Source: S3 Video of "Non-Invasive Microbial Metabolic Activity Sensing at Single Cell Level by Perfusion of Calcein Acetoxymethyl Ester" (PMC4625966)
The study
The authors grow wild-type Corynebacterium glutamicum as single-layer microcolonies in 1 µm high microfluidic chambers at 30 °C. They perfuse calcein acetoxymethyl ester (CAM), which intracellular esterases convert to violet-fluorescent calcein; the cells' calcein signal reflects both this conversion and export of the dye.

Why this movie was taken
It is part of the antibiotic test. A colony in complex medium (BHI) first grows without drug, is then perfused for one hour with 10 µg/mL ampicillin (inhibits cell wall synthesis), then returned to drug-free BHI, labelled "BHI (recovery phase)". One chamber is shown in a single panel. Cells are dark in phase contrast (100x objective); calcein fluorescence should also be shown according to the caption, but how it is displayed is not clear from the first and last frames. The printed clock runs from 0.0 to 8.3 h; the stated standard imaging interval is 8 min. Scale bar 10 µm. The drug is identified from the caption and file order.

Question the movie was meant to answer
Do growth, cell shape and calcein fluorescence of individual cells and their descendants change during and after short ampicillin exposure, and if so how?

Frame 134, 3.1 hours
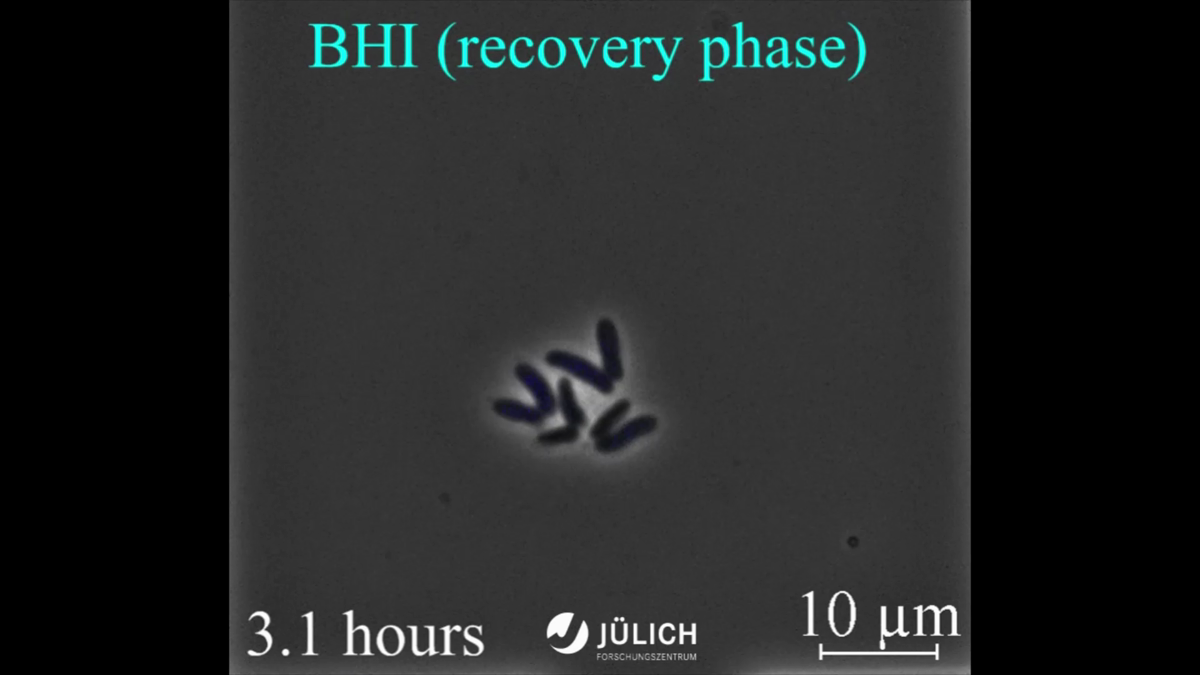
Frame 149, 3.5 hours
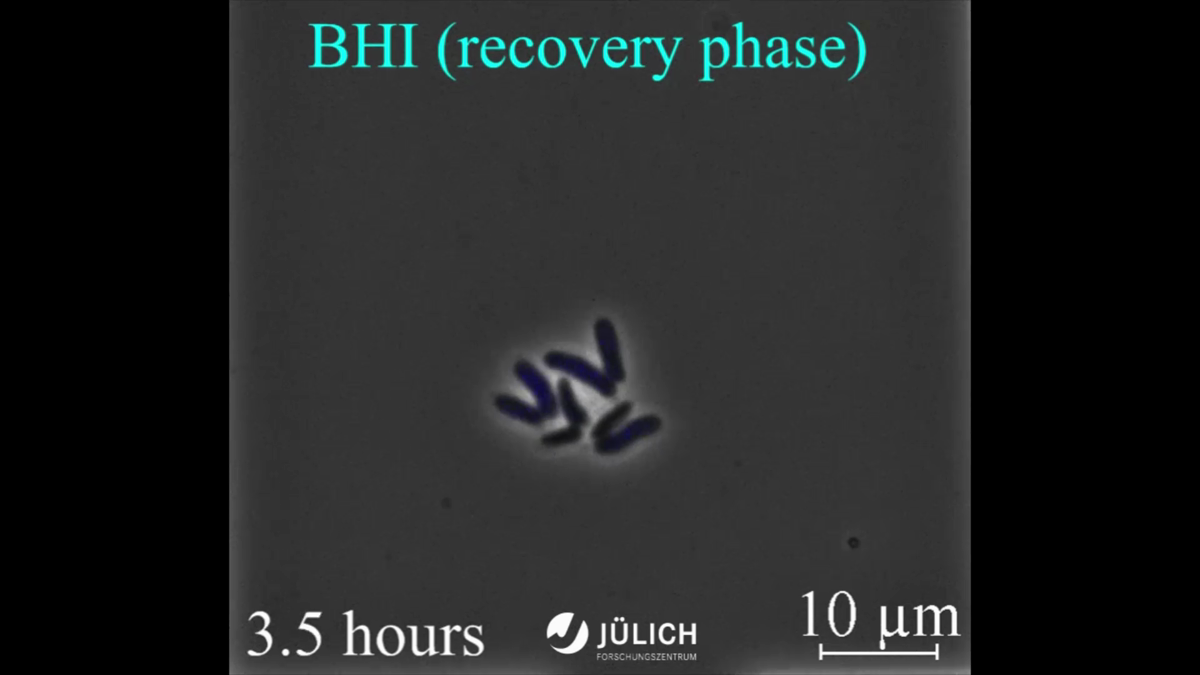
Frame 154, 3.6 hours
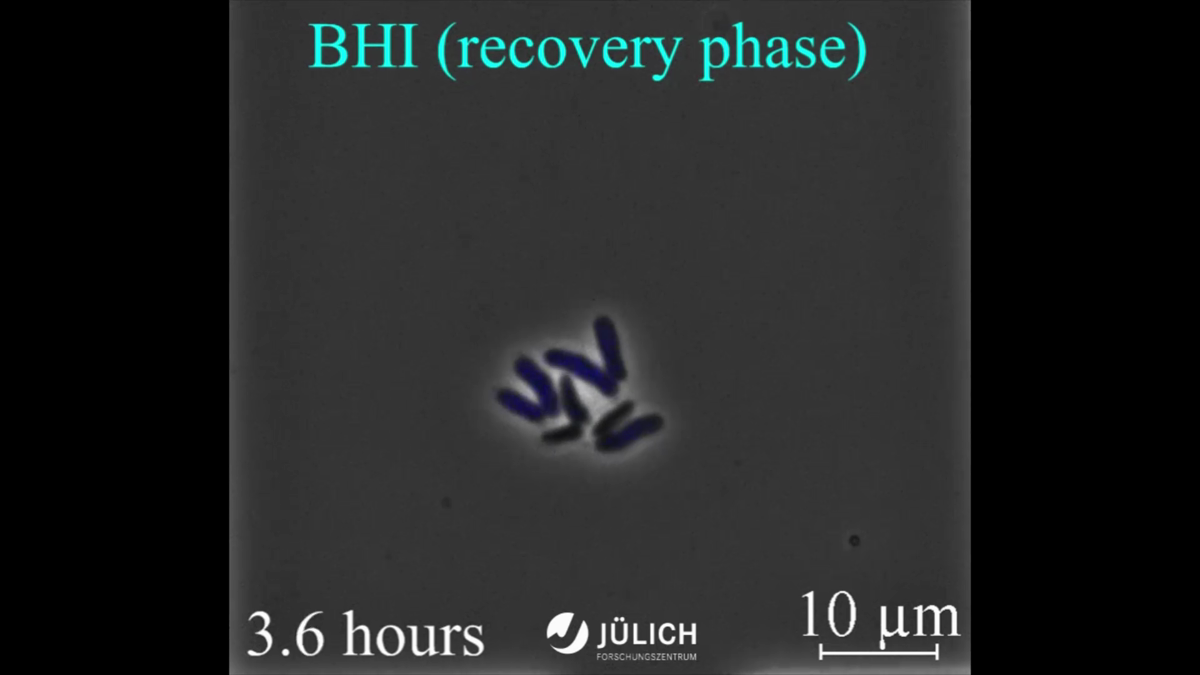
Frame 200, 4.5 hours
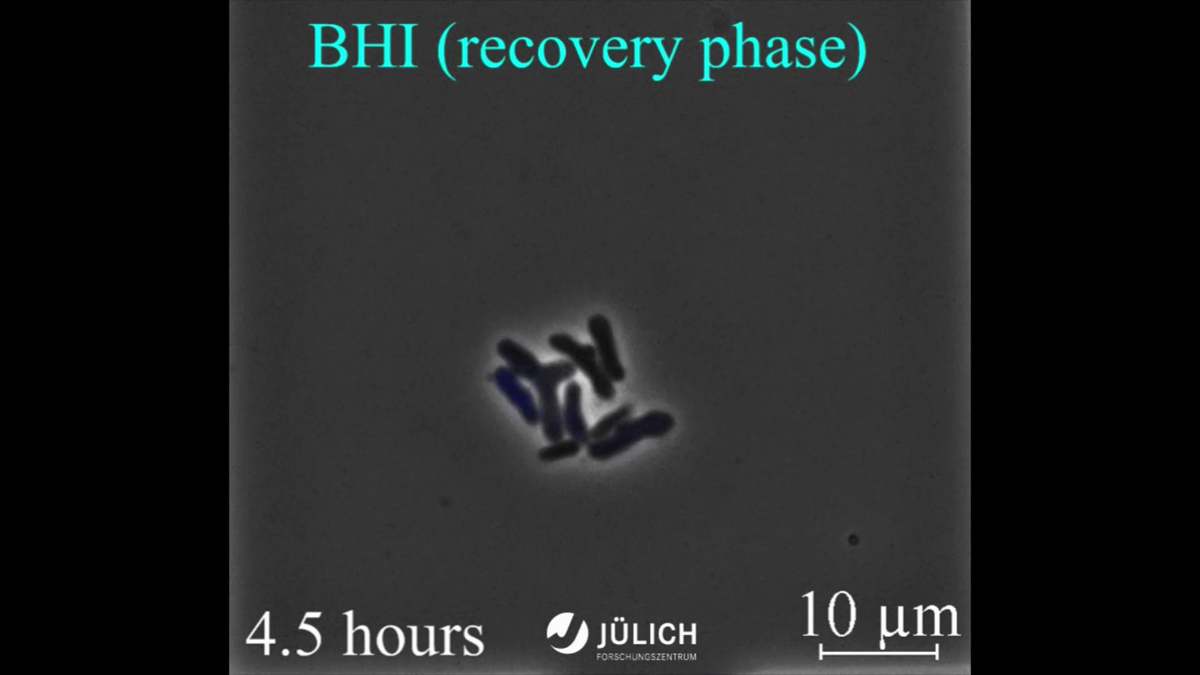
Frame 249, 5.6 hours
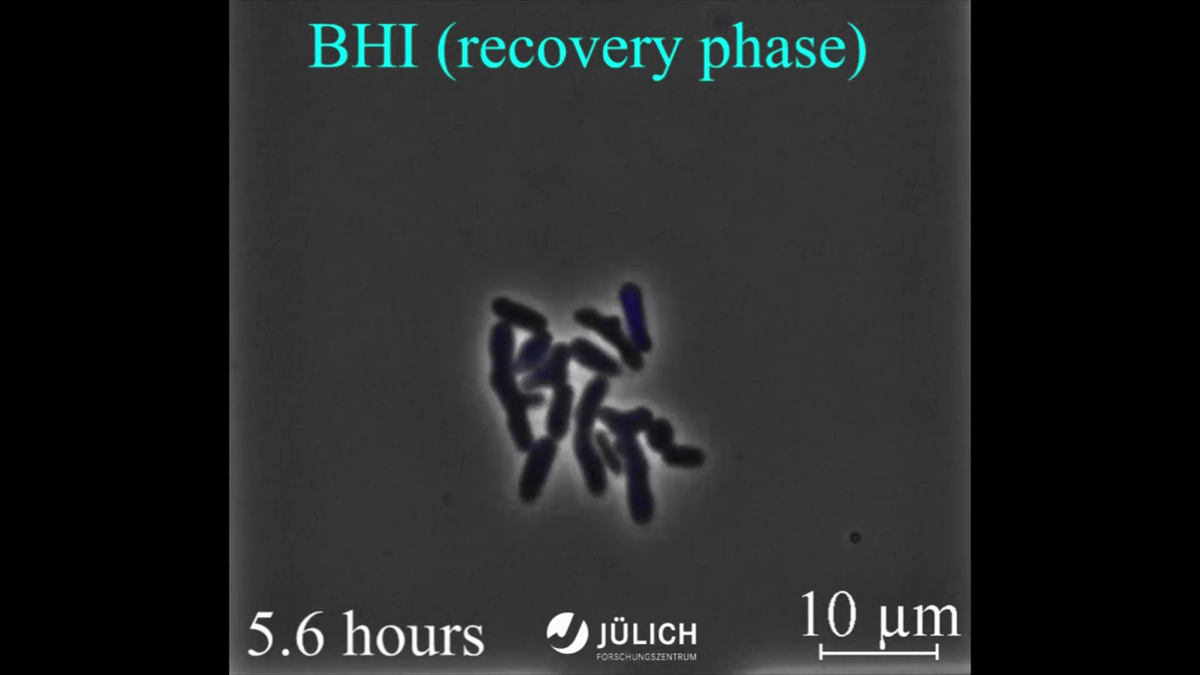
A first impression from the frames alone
Calcein rises to a peak in several slow cells just before two opposite outcomes: branching outgrowth or abrupt arrest. Seen: calcein rises at about 3.6 h in the inner left cell and in both upper-pair arms. Within the next few images the inner left cell swells, branches and dims. The upper oblique cell raises a side bump, then both upper arms lose nearly all dye and stop lengthening by about 4.0 to 4.3 h. Dimming is thus shared by cells that succeed and cells that fail, so it is not a death signal by itself. Inference: cells may reach a checkpoint-like moment when wall synthesis restarts, with export or permeability changing at the same time. In the upper pair the new wall patch may have failed briefly and resealed, because the cells stay dark and relabel later. Simple dilution cannot explain near-total dye loss in cells that hardly grow.

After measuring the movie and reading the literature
Two recovering bacteria leak; one clearly refills
About two hours after ampicillin was washed out, two of eight bacteria in one chamber lost nearly all their dye and stopped enlarging, each measuring slightly smaller in the same image, and at least one of them later filled with dye again, while neighbours that kept growing dimmed only partly.

No permeability dye, mutant or second ampicillin chamber was available, so the cause below is inferred from one chamber of eight cells.

The first reader's description holds. At about 3.6 h calcein is high in the inner-left cell and both arms of the upper V, and all three then dim. Area measurements change the meaning.

The rise is partly common: four of eight cells brighten in one image at frame 154, including the outer-left cell, which accelerates only later, while dye-less cells do not change. The upper arms had already gained 39% and 28% in area. I see no support for a checkpoint.

After frame 154 there are six large dye drops. In four, area rises; the inner-left cell halves its dye, keeps a moderate level, branches and proliferates. This fits the paper's account that arrested active cells are bright and export calcein on regrowth. In two, area falls in the same image: the right arm by about 7.7% at frame 166, the oblique arm by about 15% at frame 178, beside its new bump. Both go nearly dye-less and stop enlarging but stay phase-dark. The decreases hold at four thresholds and in separate colour channels.

Several measurements weaken this. The right arm's step is only 2.4 times the robust spread. Two cells shrank 10-12% around the end of ampicillin without losing dye; another shrank 11% with partial loss and later grew well; a dye-less cell later showed a 7% step. Shrinkage is thus neither specific to dye loss nor to failure. Still, four of the six strongest shrinkages among 216 cell-steps coincide with one of 16 large dye drops.

The right arm later refills from 1.4 to 37 units, which needs esterase and a barrier that holds calcein. The oblique arm's weaker refill may be colour bleed, and the right arm's late enlargement is uncertain. Burst iron-starved cells in S8 fade and, by eye, stay dark. In the chloramphenicol colony much larger dye loss accompanies rising total area.

I favour a temporary, survivable loss of containment as weakened wall is loaded by regrowth, at 0.45. Mechanosensitive channels, known to respond to penicillin here, would look the same; efflux plus measurement noise is also possible.

Fig 10A plots the peak and fall without identity or area. The nearest paper opened shows calcein loss with PI entry under continuous ampicillin. What is left as new is one clear leak-and-refill, plus one probable leak, after drug removal.

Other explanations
Mechanosensitive channel opening. For: penicillin activates MscCG in C. glutamicum, which also has one MscL-like channel; explains solute loss, shrinkage and reversal without a breach. Against: whether these pass calcein is untested; arrest lasts over an hour. 0.27. 
Ordinary strong efflux, with the shrinkage as segmentation noise or normal fluctuation. For: D about 2.4 robust units; uncoupled shrinkages in G, E and A; shared peak. Against: C about 4.5 units, four thresholds, separate channels, lasting halt in both. 0.2. 
Lamp, CAM supply or video coding. For: shared rise at 154; frame 166 is one of the refreshes spaced 33 frames apart, probably codec keyframes. Against: A keeps 22-30 units while C and D fall; C's collapse at 178 is not at a refresh; Fig 10A shows the 3.5 h peak and fall. 0.05 for the drops; higher for part of the rise. 
Permanent death. Against: D refills by esterase conversion to the highest level of the cells compared. 0.03.

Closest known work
Nearest, PMC5007472 (opened): same group and organism, continuous ampicillin with PI and violet calcein; injured cells lose calcein as PI enters, lysed ghosts keep their shape, PI-negative arrested cells become bright. Left as new: one bacterium, after drug removal, losing dye and later refilling. 
PMC3869158 (abstract only): channel-less E. coli under osmotic stress release GFP yet some stay phase dark; recovery not checked. 
PMC8372035 (passages): E. coli beta-lactam bulging and lysis, turgor dependence. 
PMC7835871 (passages): penicillin-activated solute channels in C. glutamicum. 
PMC12074638 (passages): E. coli ampicillin persisters with L-form-like recovery; no leak-and-refill seen in the passages read.

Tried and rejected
Checkpoint before restart: not supported. Simple dilution: rejected for the abrupt drops of B, C and D (dye roughly halves or worse with under 7% area gain). Shrinkage created by the blue overlay: made unlikely by single-channel segmentation, by drops with area gain in A, B and E, and by the chloramphenicol colony. Shrinkage as a marker specific to failure: rejected, since H and E shrank and later grew. First chloramphenicol measurement had included background and was redone. C's area after frame 315 and F's after 225 are mis-segmented and not used.

